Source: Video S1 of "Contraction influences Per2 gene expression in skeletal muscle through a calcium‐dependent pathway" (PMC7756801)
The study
The authors ask whether muscle contraction itself, apart from the other signals of exercise, affects clock genes. They use human biopsies, isolated mouse soleus muscle and cultured mouse C2C12 myotubes given electric pulse stimulation (EPS), a treatment used to make myotubes contract.

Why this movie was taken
It is a check on the EPS model. Live differentiated C2C12 myotubes were loaded with fluo-4 (green, brighter when cytosolic calcium rises) and filmed during EPS. The stated protocol is 1 Hz, 2 ms pulses, 30 V, for 30 min. The methods describe an LSM 780 confocal microscope. There is one view at a time, but the first and last frames differ: the first is a close view of a few cells on black, the last looks like a camera recording of a microscope screen with many cells. Where the view changes, and whether the second uses the same setup, is not stated. No clock, scale bar or pulse marker is visible in those two frames; playback speed is not stated.

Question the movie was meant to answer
Does EPS change intracellular calcium in the myotubes and, if so, how does any change relate in time to the pulses?

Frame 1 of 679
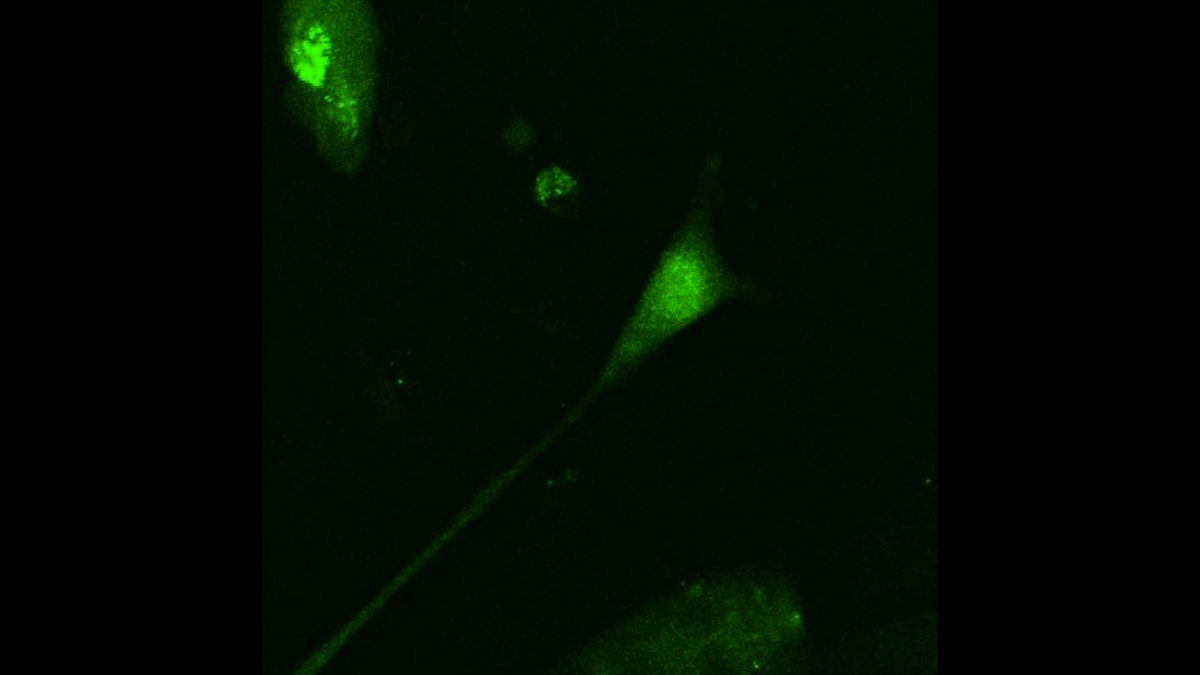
These are cultured C2C12 muscle cells, which fuse and differentiate into myotubes that can contract. In skeletal muscle, depolarisation of the surface membrane moves the voltage sensor Cav1.1, which opens RyR1 on the sarcoplasmic reticulum. The released calcium binds troponin C and permits contraction, and SERCA then pumps it back. EPS tries to drive this chain without a nerve. If each pulse triggers release, fluo-4 should flash about once per second. Slow or irregular rises would suggest weaker coupling, IP3-receptor release or calcium entry.

Here the central cell holds a moderate fluo-4 signal, strongest in its swollen body, probably around the nucleus, and fainter along its long thin process. Much of that gradient may reflect cell thickness and dye content, since single-wavelength fluo-4 does not give absolute calcium. The cell shows one swelling and no visible striations, so it could be a thin myotube or an unfused, differentiating myocyte. The neighbour at the upper edge carries intense clustered puncta, probably dye trapped in organelles, or a stressed cell. The broad cell below is dim, and the small speckled round body may be a dying cell or fragment.

One frame cannot tell rest from response, nor whether pulses have begun; it serves as the reference for later changes.

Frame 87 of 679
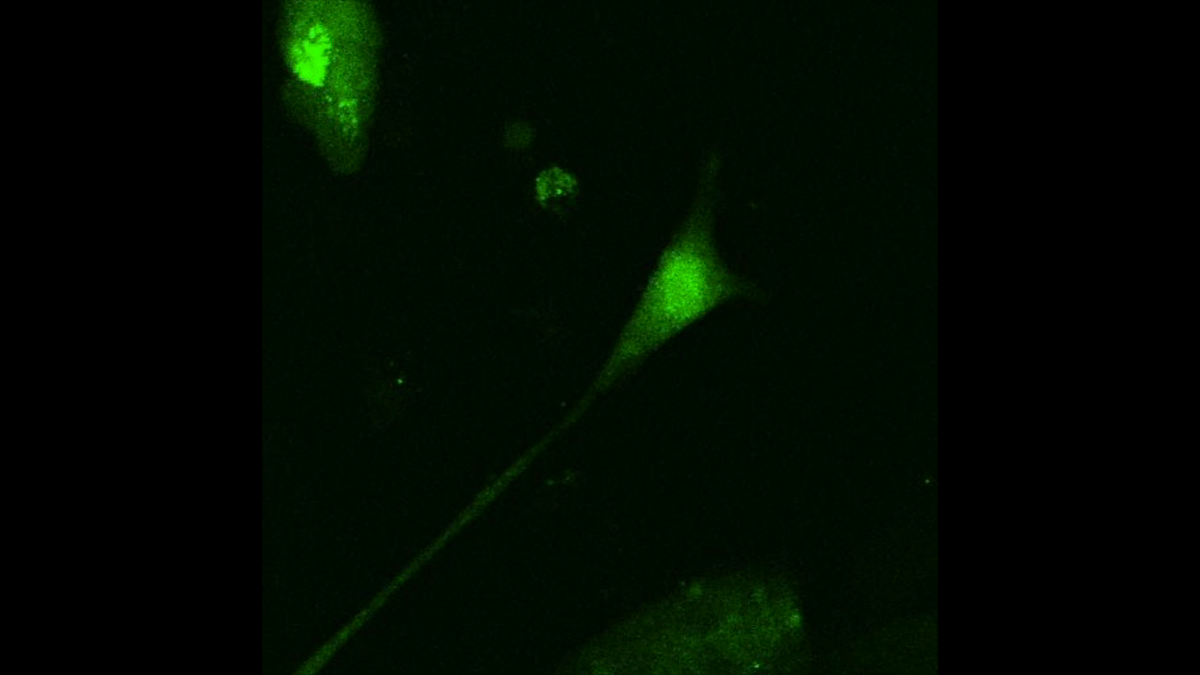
The central cell fires five calcium transients, evenly spaced about 17 to 18 frames apart. Each time fluo-4 jumps almost at once, to about 2.7 times its low level in the body cytoplasm and about four times in the long process, then decays to nearly the same low level before the next. A steep rise with slower recovery fits release from the sarcoplasmic reticulum followed by SERCA reuptake, though fluo-4 cannot show which channel opens.

The upper neighbour's diffuse signal roughly doubles on the same beat. The broad lower cell follows too, but rises only by about a fifth to a quarter, so it is excitable and either releases less calcium or holds dye that responds less. The speckled body stays flat, as a dying cell or fragment would, which rules out a field-wide brightness artefact. Cells without visible contact keep one clock-like rhythm, so a shared trigger such as EPS is much likelier than independent spontaneous firing, although no pulse is marked.

The long process sometimes brightens while the body is still dim. Allowing for a top-to-bottom scan, with about four images per cycle, body and process rise together, so this is a release caught mid-scan and not slower clearance or a wave.

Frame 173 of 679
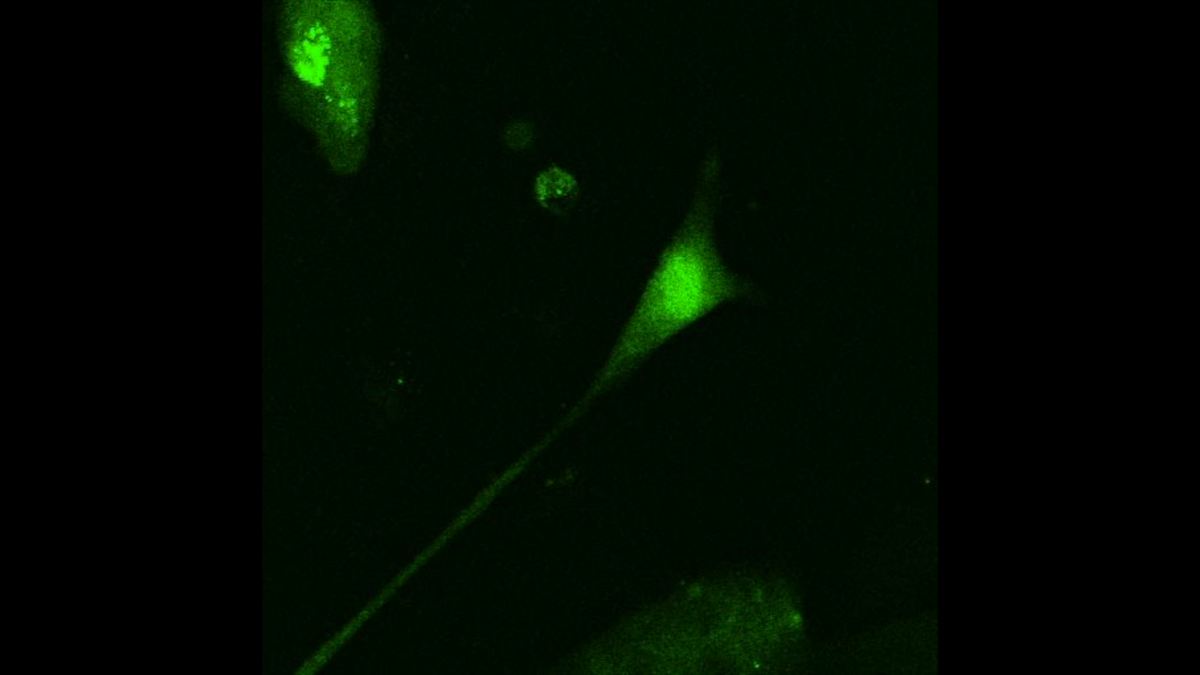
The central cell fires five more transients at the same spacing, with the same low level between them and no fading of the response. Each release must therefore be followed by full removal, probably SERCA refilling the sarcoplasmic reticulum with help from plasma-membrane extrusion. A cell overwhelmed by electrical damage would more likely show a climbing baseline, which is absent. In C2C12 myotubes driven by light at 1 Hz, repeated transients likewise keep similar amplitudes (PMC5593883).

The upper neighbour and, weakly, the broad lower cell keep the same beat, while the speckled body stays flat. Spontaneous oscillators would be expected to drift out of step over ten cycles, so these cells are probably being paced. The unmarked pulses and unstated playback speed still prevent matching to 1 Hz.

Clearance differs within the central cell. The narrow cytoplasm leading to the process loses half its rise in about a fifth of a cycle, the cytoplasm beside the presumed nucleus in about two fifths, and the nuclear region in nearly two thirds. At this moment the cytoplasm near the process is already back to its low level while the nuclear region is still falling. The nuclear peak saturates the display, so its decay may be somewhat overstated.

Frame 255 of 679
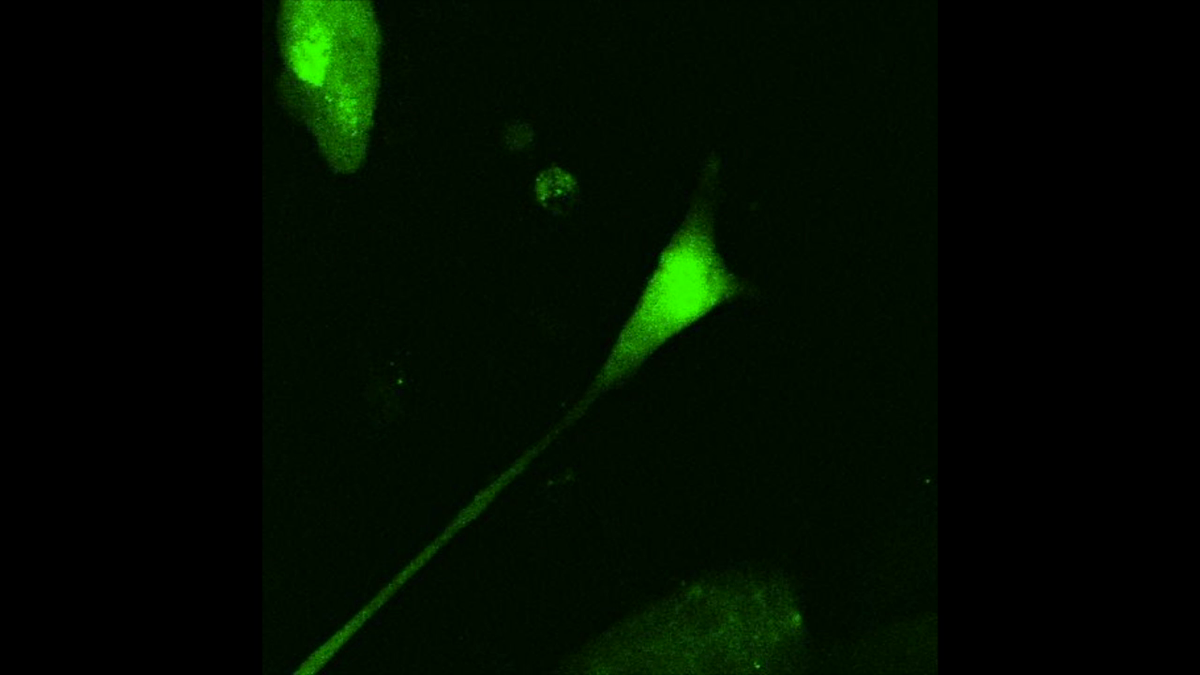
The central cell fires five further transients on the same beat, making about fifteen in this view with no change in spacing. Several scans catch the first moment of release, when the cytoplasm around the presumed nucleus and the process are already bright while the nuclear centre is a darker patch inside a bright ring. By the next scan that centre is the brightest part of the cell, and it decays last.

This order survives correction for scan timing, because cytoplasm on the same scan lines has already reached its peak. Calcium is therefore probably released into the cytoplasm and then diffuses through nuclear pores. In electrically paced cardiomyocytes, fluo-4 also shows nuclear transients that peak and decline later than cytoplasmic ones (PMC4405540). The pattern does not separate RyR1 from IP3 receptors.

The upper neighbour stays dim in scans where the central body has just risen, because it is scanned first; once that is allowed for, its onset agrees with the body and process to within a few per cent of a cycle. The broad lower cell keeps its small rise in step. One steep onset shared across separate cells strongly favours an external trigger such as EPS. Low levels between peaks show that clearance still works. No clear shortening is visible.

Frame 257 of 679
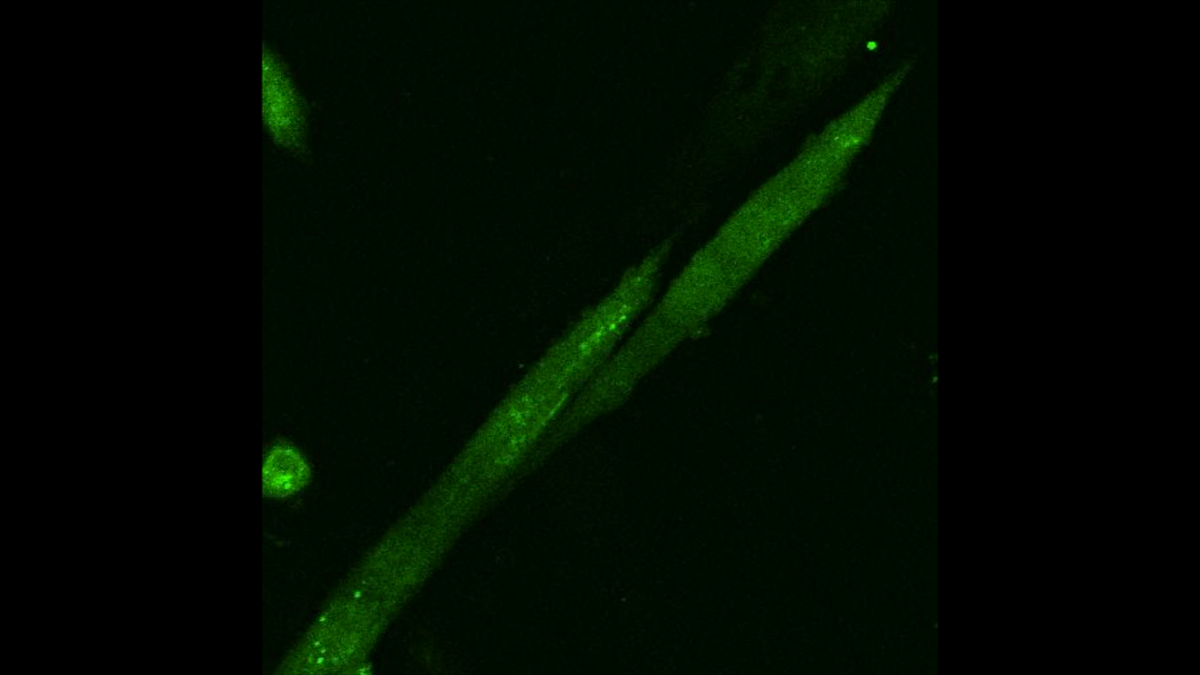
The movie now cuts to different cells, so the lower fluo-4 signal is not calcium being cleared: the central cell was last seen at a peak, and its recovery from that rise is not shown.

Two long, broad, nearly parallel cells lie side by side, their tapered ends overlapping. This shape fits fused myotubes better than the earlier single-bodied cell did, though neither nuclei nor striations can be made out to confirm fusion. Both carry a fairly even signal along their length, which one moment cannot assign to rest or to a release already under way. The bright puncta, mostly in the left-hand cell, are probably dye held in organelles rather than local calcium release.

If these are more mature myotubes, Cav1.1–RyR1 coupling should be better developed, and a pulse should raise calcium almost together along each cell. Because the two lie so close, a shared rise here could come from contact as well as from EPS.

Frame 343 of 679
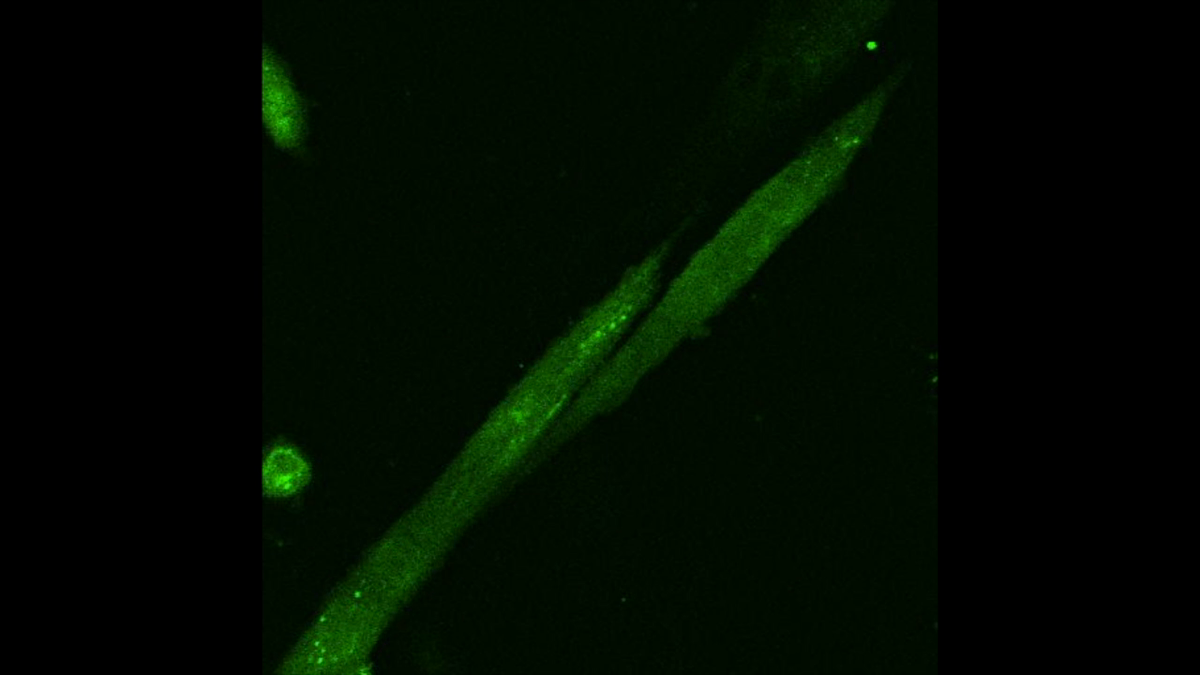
Both myotubes fire calcium transients together, five in this interval, at the same 17-to-18-frame spacing as the cells in the first view. Fluo-4 is already raised at the cut, falls, then repeatedly jumps to about 1.8 to 2 times its low level and declines again. The rise is steep and the decline slow, taking most of the cycle, so what looks like a gradual climb in widely spaced frames is several fast releases caught at different phases. Two fields sharing one rhythm points to a common pacemaker, most simply the EPS.

With scan timing allowed for, both cells and all parts of each rise within about 2% of a cycle of one another. Depolarisation spreading over the whole membrane and opening release sites along its length would produce that, as Cav1.1–RyR1 coupling does; a slow wave would not. Now a new release has been caught partway down the scan, so the upper end of the right-hand myotube still looks dim while the rest of the pair is bright.

The puncta and the small round cell beside the pair hold steady, which supports trapped dye and argues against a field-wide brightness change. A faint broad cell above the pair does not respond. No obvious shortening is visible.

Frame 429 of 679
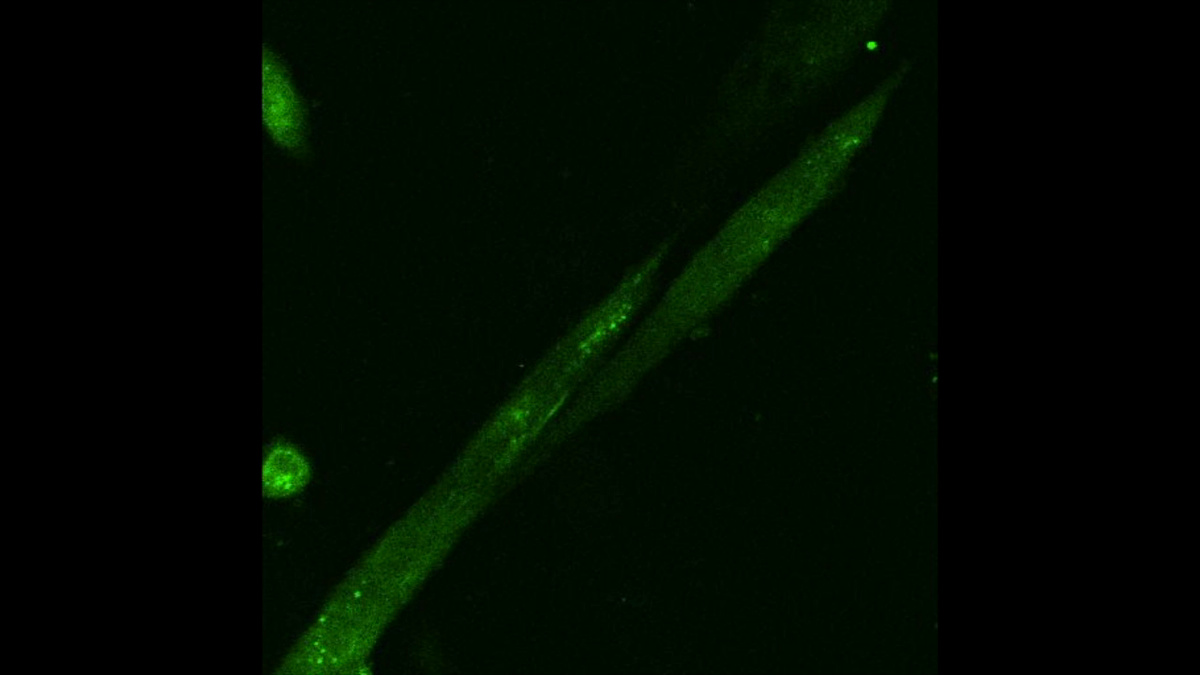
Both myotubes keep firing together, five more transients on the unchanged beat. In some scans only the upper regions or only the lower left-hand myotube look bright, and here the lower left-hand myotube has risen while everything above it is still low. The boundary crosses both cells at the same height and shifts from cycle to cycle, and the onsets line up once scan timing is allowed for. The release is therefore nearly simultaneous along both cells and has been caught mid-scan; it is not a calcium wave travelling down the myotube.

The puncta and the round cell hold steady. The cell at the edge of the field behaves differently: its signal climbs by roughly a fifth and sinks again over several of the myotubes' cycles, without flashing on the beat. That may be a slow spontaneous calcium rise, or movement of that cell, and it shows that not every cell here is captured by the trigger.

Low levels between transients stay constant, so each release is fully cleared and no calcium accumulates. When calcium is high the myotubes' outlines look broader, but faint edges simply become visible as fluo-4 brightens, so this is not evidence of a twitch.

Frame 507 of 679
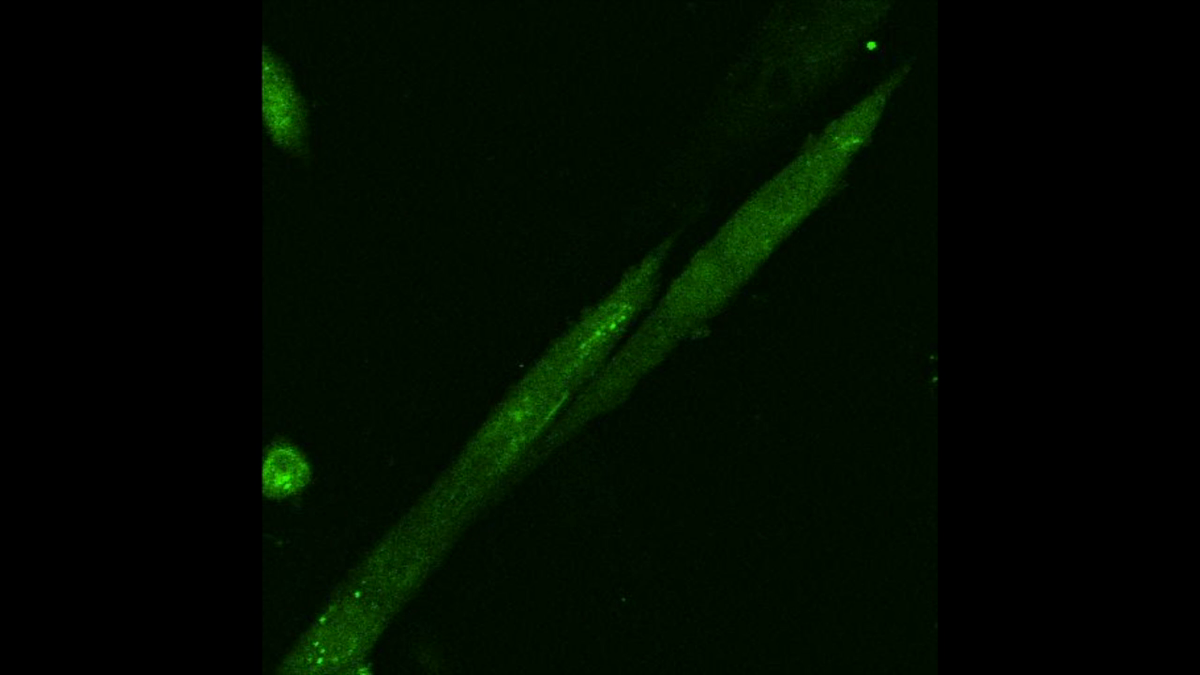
Both myotubes fire four more transients on the same beat, about fourteen in this view, with peaks and low levels unchanged. The last release lit both cells along their whole length, and calcium is now falling in both, sooner in the narrower stretches of the left-hand myotube than in the broad right-hand one. Recovery this complete and this repeatable fits SERCA reuptake and gives no sign of overload or fatigue of release.

The round cell holds steady and the cell at the left edge does not follow the beat, so these transients belong to the pair.

The bright puncta hint at mechanical work. After each release those near the upper end of the left-hand myotube and those near its lower end draw slightly toward each other, by about 0.2% of the distance between them, and move back as calcium falls. The isolated bright spot and the round cell hardly move. Brightening alone could account for only a small part of the shift, so it probably reflects a very weak twitch, with sarcomeres too immature or the cell too firmly attached to shorten more. It is close to the limit of what these images resolve. The right-hand myotube shows no such shift.

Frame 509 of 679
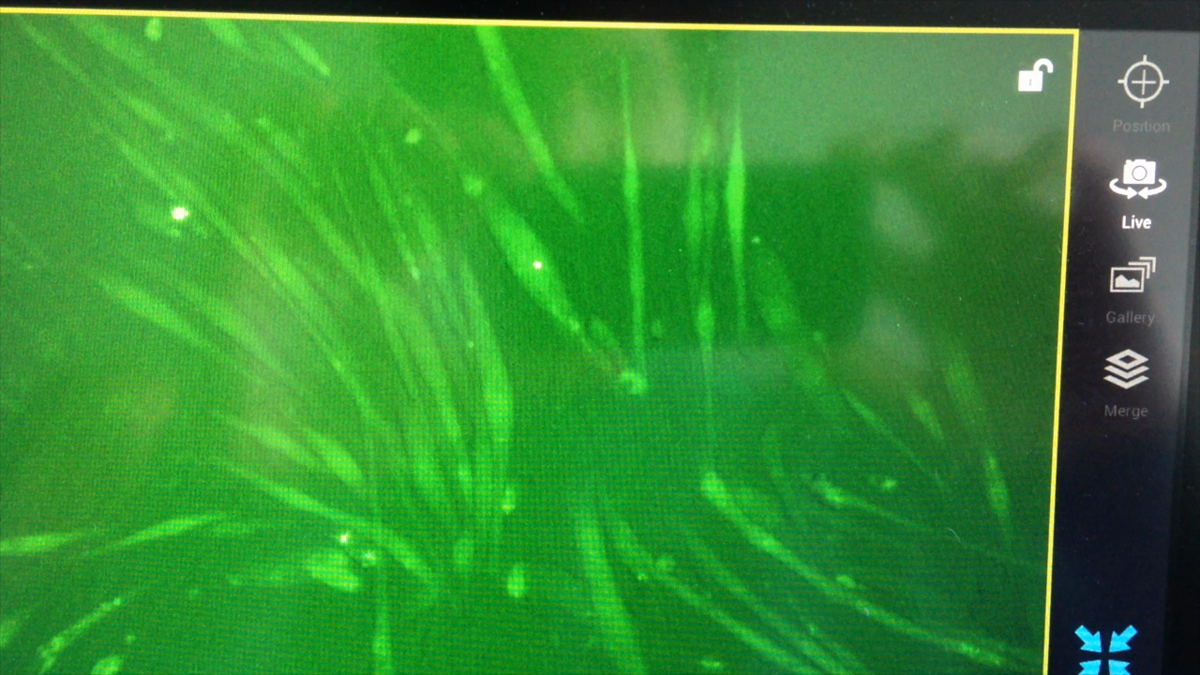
The movie cuts to a wider culture, so the higher overall signal is not a calcium surge, and the recovery under way in the previous pair is left unfinished. Many long, tapered muscle cells lie in locally aligned, curving bundles, the arrangement C2C12 cells take up as they line up, elongate and fuse. The broader, longer ones are probably myotubes and the short, thin ones unfused myocytes, but nuclei cannot be counted to confirm it.

Most cells carry a moderate fluo-4 signal, with differences that may reflect thickness and dye loading as much as calcium. The few very bright compact spots are probably rounded, dying cells or trapped dye.

This view can test whether separate cells rise together. A shared pulse should brighten distant bundles at once, whereas spontaneous activity should be scattered. If the live display comes from a camera that exposes the whole field, the scan-timing problem should also ease. One moment cannot establish rest or response, nor whether EPS is on.

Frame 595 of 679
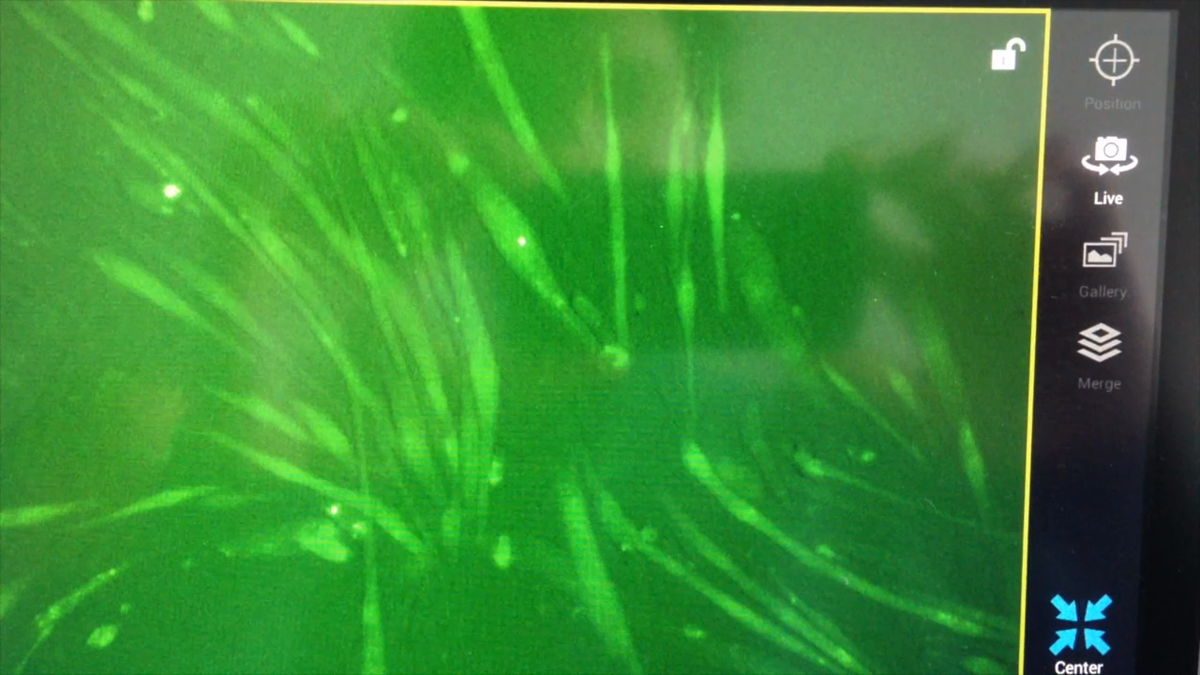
Many myotubes across the culture flash together, three times in this interval and about 30 frames apart. Once the drift of the filmed display is removed, fluo-4 jumps in about twenty elongated cells, including the broad lower-central myotube, the upright thin cells, the curved bundle beside it and the long cells on the left, then sinks before the next jump. The brightening fills the cells, while the spaces between them stay unchanged, so it is not the recording camera's exposure. Some cells do not take part, such as the large spindle carrying a bright spot over most of its length and the compact round cells.

Cells far apart and not in contact start rising at about the same moment, within what a display that refreshes only every several frames can show. A pulse reaching the whole dish does that; scattered spontaneous firing would not. If this segment plays at the usual 30 frames per second, the spacing is one second, the stated 1 Hz of the EPS, but the playback rate is not given. In other C2C12 cultures pulsed at 1 Hz, calcium rises in step with the pulses (PMC3534077).

Each rise is small on screen, about a tenth of the displayed brightness, probably diluted by background glow. No sustained climb appears, and no cell visibly shortens.

